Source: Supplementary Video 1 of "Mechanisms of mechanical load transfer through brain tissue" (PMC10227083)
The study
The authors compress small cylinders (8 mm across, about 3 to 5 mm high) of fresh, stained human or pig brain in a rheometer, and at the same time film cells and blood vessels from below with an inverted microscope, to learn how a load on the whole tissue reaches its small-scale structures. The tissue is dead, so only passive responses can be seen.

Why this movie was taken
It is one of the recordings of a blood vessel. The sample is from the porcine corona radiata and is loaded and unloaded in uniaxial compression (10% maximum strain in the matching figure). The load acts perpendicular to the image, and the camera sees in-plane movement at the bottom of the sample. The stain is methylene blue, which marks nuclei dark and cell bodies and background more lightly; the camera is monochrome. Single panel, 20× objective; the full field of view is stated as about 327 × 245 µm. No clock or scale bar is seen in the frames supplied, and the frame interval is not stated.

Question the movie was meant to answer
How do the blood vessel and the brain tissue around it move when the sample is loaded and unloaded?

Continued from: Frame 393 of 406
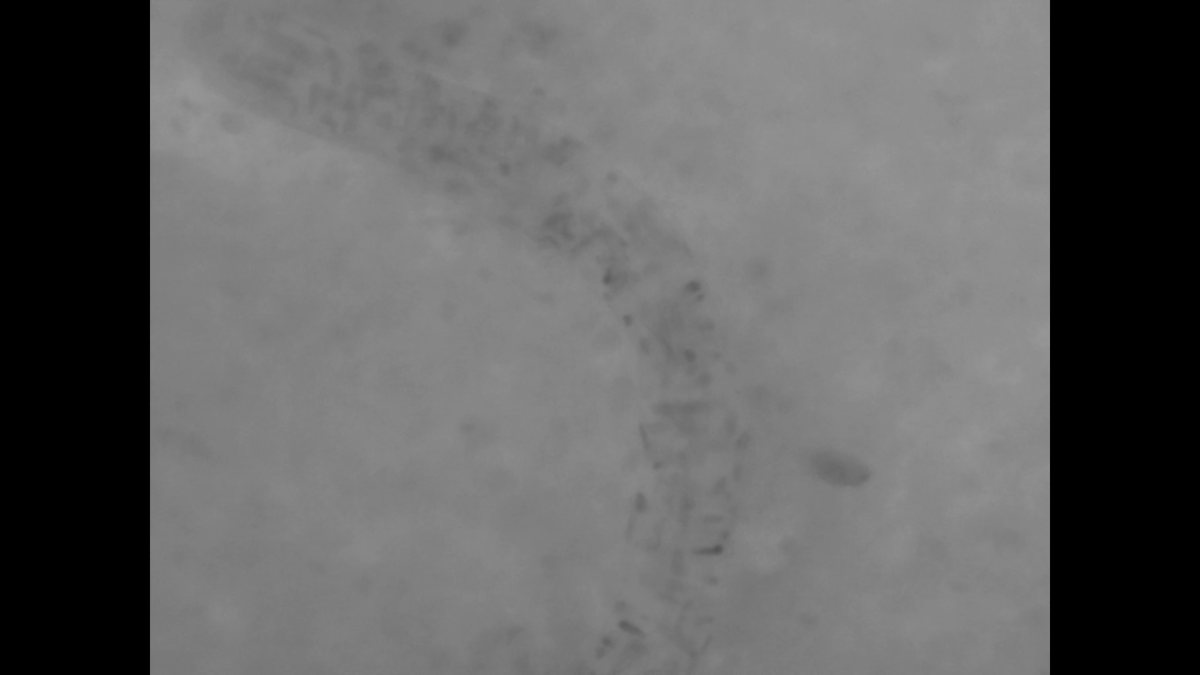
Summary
A small vessel with a nucleus-studded wall runs through soft, fluid-rich white matter, and both respond only passively. The tissue is already moving by frame 31, and it moves without a pause, because the apparent stillness around frame 73 is one picture repeated. By frame 287 the body beside the vessel has gone about 15 µm from its first sharp view, and white matter elsewhere about 7 µm near the lower vessel to more than 20 µm beyond the bend. Lower wall nuclei move only about 2 µm and those at the bend 3 to 4 µm. The upper vessel moves 7 to 16 µm, so the vessel tilts by about 5° above the bend.

Between frames 62 and 107 the tissue outside the bend outruns the wall, and a pale strip opens along the convex flank. From frame 107 to 287 motion fades, as expected of viscoelastic or poroelastic settling under held strain, though no force trace confirms this. Recoil starts just after frame 287 and is fading by frame 393, when the body has regained about 45% of its path. The vessel stays continuous, with stable calibre in its lower stretch.

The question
The movie answers largely. Vessel and white matter move in the same direction under load and partly return, but the lower vessel stays almost still while tissue on both sides moves past it. The difference arises within about 10 to 15 µm of the wall and follows its outline, while the upper vessel is carried with the tissue. This agrees with the authors' caption: tissue around the lower vessel detaches and is displaced, leaving a sliding interface.

Shear above a plate that restrains the lowest layer may contribute, and one focal plane cannot exclude it. Loading and unloading times are inferred from the motion, and recovery is incomplete when recording ends.

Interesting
First, the slip is mostly not undone. By frame 393 lower wall nuclei have regained 70 to 80% of their small displacement, but the spot outside the bend only about 18%, and the pale strip is narrower yet still open. I am fairly sure of the difference. Lost adhesion or friction at the wall is my favoured cause; delayed recovery is the alternative. Confocal tracking at matched depth, repeated cycles and longer recovery would test it.

Second, a cluster of dark nuclei some 40 µm from the lower wall moves and recovers like the vessel, not like the tissue nearby. It may be a side branch, which could also anchor the lower vessel. My confidence is moderate. Staining for collagen IV and optical sections would show whether they connect.

Third, short bars lie across the lower vessel, resembling smooth-muscle nuclei and suggesting an arteriole, and the strip that opens may be its perivascular space. My confidence is moderate for the first and low for the second, because defocus can also look pale. Staining for smooth-muscle actin, aquaporin-4 and laminin during loading would show which layer shears.

